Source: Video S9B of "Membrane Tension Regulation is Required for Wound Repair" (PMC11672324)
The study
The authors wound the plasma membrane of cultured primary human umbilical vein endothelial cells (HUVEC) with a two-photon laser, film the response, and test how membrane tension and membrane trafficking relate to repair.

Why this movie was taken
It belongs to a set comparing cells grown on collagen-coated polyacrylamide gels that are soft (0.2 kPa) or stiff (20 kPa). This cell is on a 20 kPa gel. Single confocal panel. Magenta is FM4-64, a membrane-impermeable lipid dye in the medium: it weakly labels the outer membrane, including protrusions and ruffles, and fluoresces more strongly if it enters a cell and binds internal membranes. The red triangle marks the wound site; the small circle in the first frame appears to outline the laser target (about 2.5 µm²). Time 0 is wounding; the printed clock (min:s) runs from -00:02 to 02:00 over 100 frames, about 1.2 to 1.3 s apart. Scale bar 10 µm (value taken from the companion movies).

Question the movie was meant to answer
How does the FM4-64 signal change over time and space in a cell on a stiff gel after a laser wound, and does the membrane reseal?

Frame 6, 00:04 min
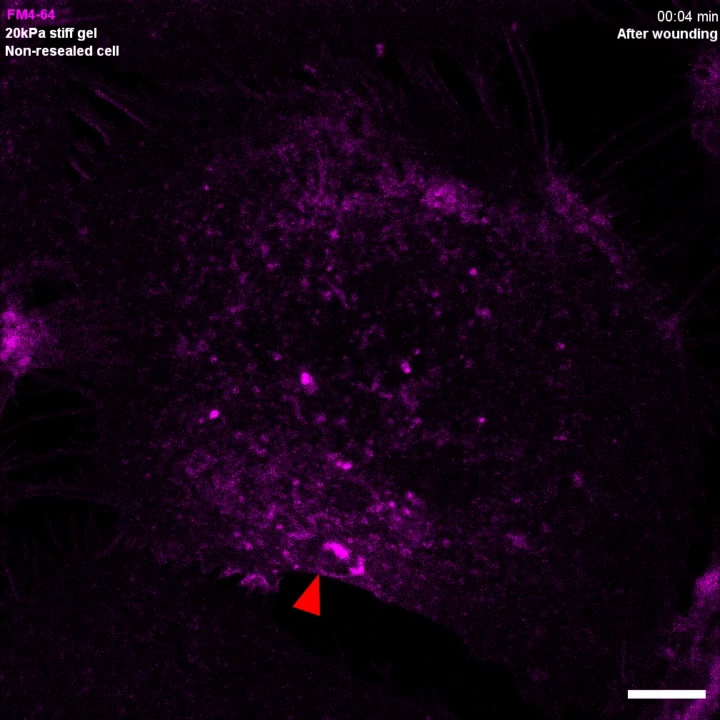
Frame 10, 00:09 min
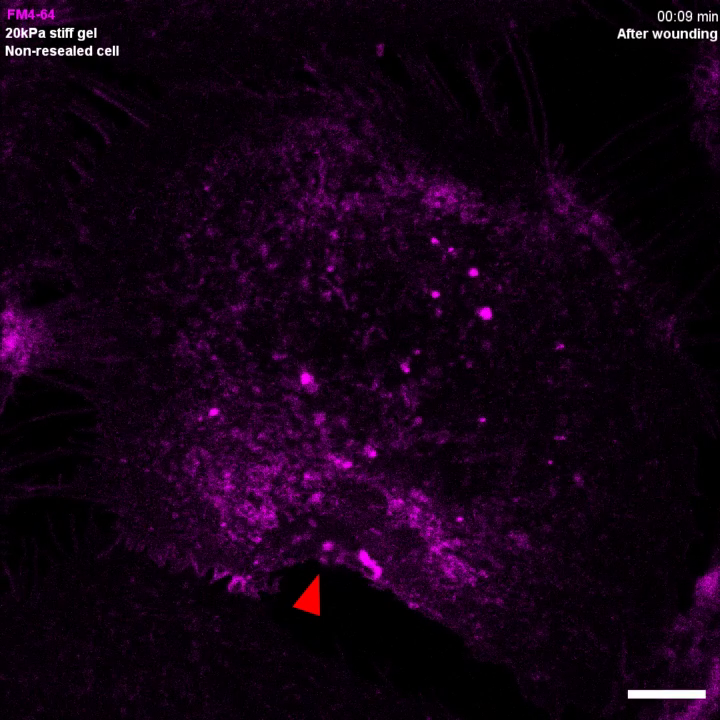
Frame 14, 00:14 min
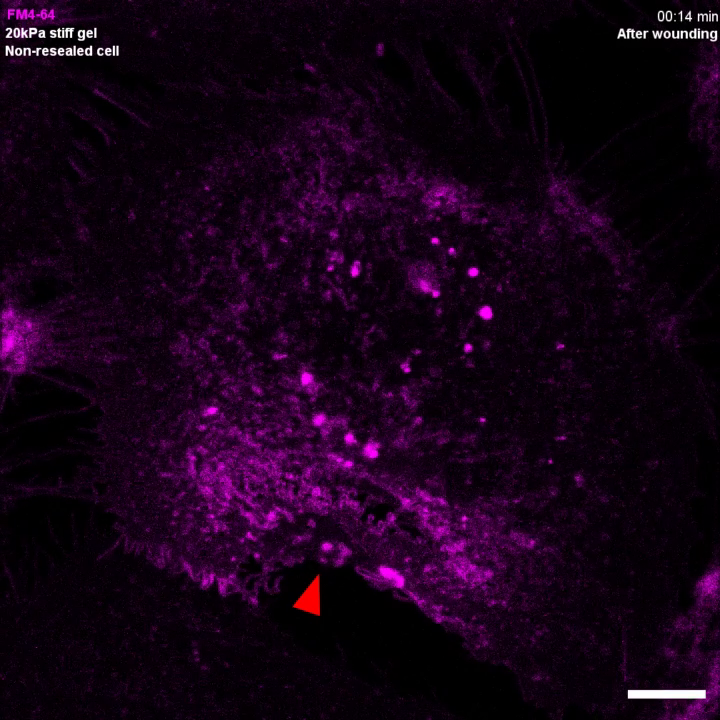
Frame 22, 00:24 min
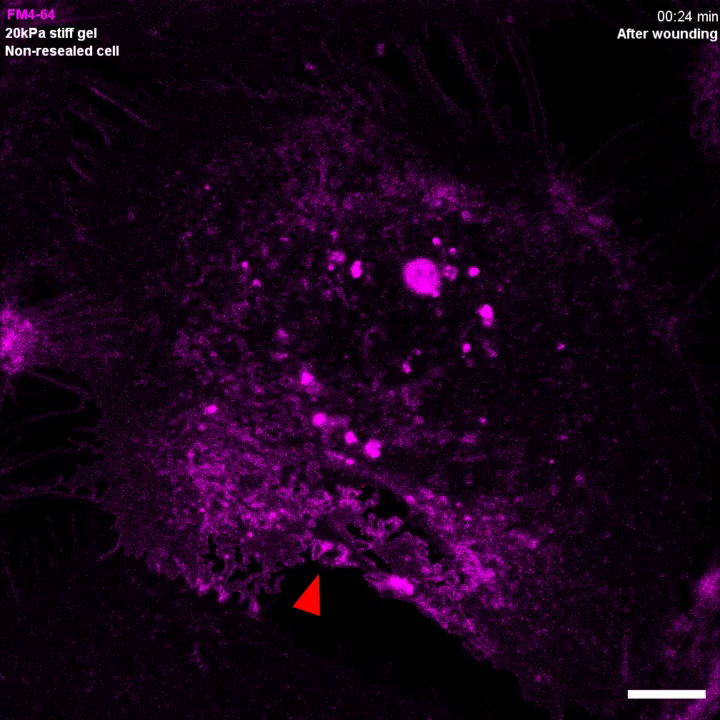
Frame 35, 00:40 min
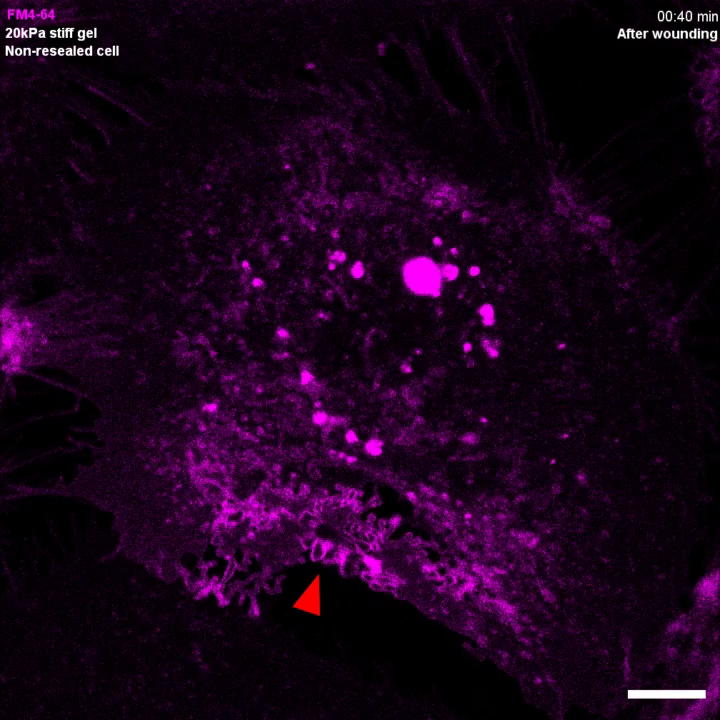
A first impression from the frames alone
A several-micrometre body fills gradually beside a pre-lit punctum: possible secretory pod or compound-fusion compartment. Most puncta appear abruptly, but this body starts as a faint cloud with a bright spot on one side (about 00:12-00:15), fills through its whole area by about 00:24 and then holds its outline. This looks like dye entering a compartment that already had its size through a local inlet, rather than a small vesicle growing. Weibel-Palade bodies can fuse together into large secretory pods on stimulation, so this is an endothelial-specific candidate not raised in the notes. A dorsal bleb, a lipid-rich autolysosome or a membrane whorl would also fit. The even fill suggests dense internal membrane, but saturation hides internal structure.

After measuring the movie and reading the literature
Dye slowly fills a large pre-formed body
In the one movie of a wounded cell that did not reseal, one body about 4.7 micrometres wide beside the nucleus filled with membrane dye over about 20 seconds, starting at one side and nearly keeping its outline; what the body is, and how the dye reached it, were not tested.

No test in this material can say what the body is or how dye entered it: there is no organelle marker, z-stack, fusion reporter or second non-resealed movie. What follows concerns one body in one cell.

After a laser wound that did not reseal, the largest bright body appeared about 39 µm away on the far side of the nucleus. A small punctum lit at its future edge at frames 6-7. From frame 11 a faint disc appeared, brightest near that edge, and brightened across its area until about frame 24. From frame 12 to 24 its half-maximum area changed only from 16.6 to 18.1 µm2, while brightness rose five- to six-fold. The far side lagged: relative to the hot spot it was 0.31 at frame 14, 0.70 at 18 and 1.0 at 23. Heavy saturation came later, so the spreading is real.

Several measurements go against the first reader's fuller account. The hot spot lies 1.3-1.6 µm from the punctum with a dip between them, and the punctum loses no signal, so it may be only a neighbour. Gradual filling is not unusual: a rise of 5-7 s is ordinary among 40 sampled peaks. No dark imprint shows that the body existed beforehand. Among four other dye movies, one has a smaller body, about 2 µm2, that fills at nearly constant size at first but grows later; its direction was not measured. None has a body this large away from the wound.

The simplest reading is a pre-formed, membrane-rich organelle, probably endolysosomal. Local access to outside dye is favoured by a flat surround during filling and by onset unrelated to wound distance, but cytosolic dye in a leaking cell is nearly dark, so entry from the cytosol remains a serious rival. A Weibel-Palade pod is weakly supported: single fused granules have mean radii of 0.5-0.6 µm, more than fifty-fold smaller in volume, and this body hardly grew as it filled.

The paper uses this movie only to show failed repair. Figure 5 plots whole-cell and wound dye, and Figure S9 shows other bright bodies without comment. The nearest known result I opened is dye filling lung lamellar bodies through a fusion pore; lysosome exocytosis far from wounds is known in HUVEC. What remains new is a single example. Unsaturated z-stacks with LAMP1, VWF and a lumenal pH reporter would decide identity and route.

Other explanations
1. The same kind of body stained from the cytosol of the leaking cell (about 30%). For: non-resealed cell, massive influx reported, surround rises later. Against: flat surround during the fill; onset unrelated to wound distance. Free dye in cytosol is nearly dark (established knowledge), so neither excludes it.
2. Weibel-Palade secretory pod or cumulative fusion (about 7%). For: neighbours light in sequence and touch; both are described in endothelial cells. Against: post-fusion WPBs have mean radii of 0.49-0.61 µm, so this body (radius about 2.3 µm) has roughly 55-100 times their volume, and it was near full size when the dye arrived. No VWF or P-selectin test possible.
3. Dorsal bleb or ruffle (about 5%). Against: solid stain, fixed site and outline, little growth during filling. A z-stack is missing, so not excluded.
4. Display or focus artefact (under 3%). Against: surround and neighbours do not change together; saturation begins after the fill pattern is set.

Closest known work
Nearest: PMC2882333 (opened): in alveolar type II cells, FM1-43 diffuses through a fusion pore into a lamellar body and brightens on its lipid layers. Same: dye brightening a large organelle. Differs: cell type, secretagogue, established fusion. Left as new: one example, in one wounded HUVEC, with a measured one-sided fill and no proven pore.
- PMC10161044 (opened): same wounding assay; early-endosome and lysosome exocytosis in HUVEC, also far from the wound. Differs: vesicle counts; passages read describe no several-micrometre filling body.
- PMC4169479 (opened): post-fusion WPBs swell, hold outside dye, support cumulative fusion. Differs: about 1 µm across, hormone or ionophore.
- PMC5558267 (opened): cumulative WPB fusion in about 10% of events at pH 7.4; live FM imaging hampered by background.
- PMC8717947 (opened): WPB review citing multigranular exocytosis.
- PMC3776555 (abstract only): wound-induced lysosome exocytosis, then merging caveolar vesicles.

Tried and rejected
- Punctum as donor or inlet: no signal lost, and a dip separates it from the hot spot. Not supported.
- Wound-distance front: rho 0.05, n = 40 peaks. Weakens cytosolic entry but does not exclude it, because of the limited range and repeated peaks within one body.
- Body as a uniquely slow filler: its rise is ordinary.
- Growth after frame 25: saturation, bloom and merging neighbours; not trusted.
- Dark imprint before filling: not found.
- S8 as a full repeat: size grows later and direction was not measured.
- One-frame 'new objects' at frames 33-63 in S1 and S2 are drawn white arrows, discarded.
- TfR-pHuji movie S5: the threshold caught only broad edge changes, uninformative.
- Searches for FM filling of lipid-rich lysosomes or perinuclear bodies after wounding: no direct match.

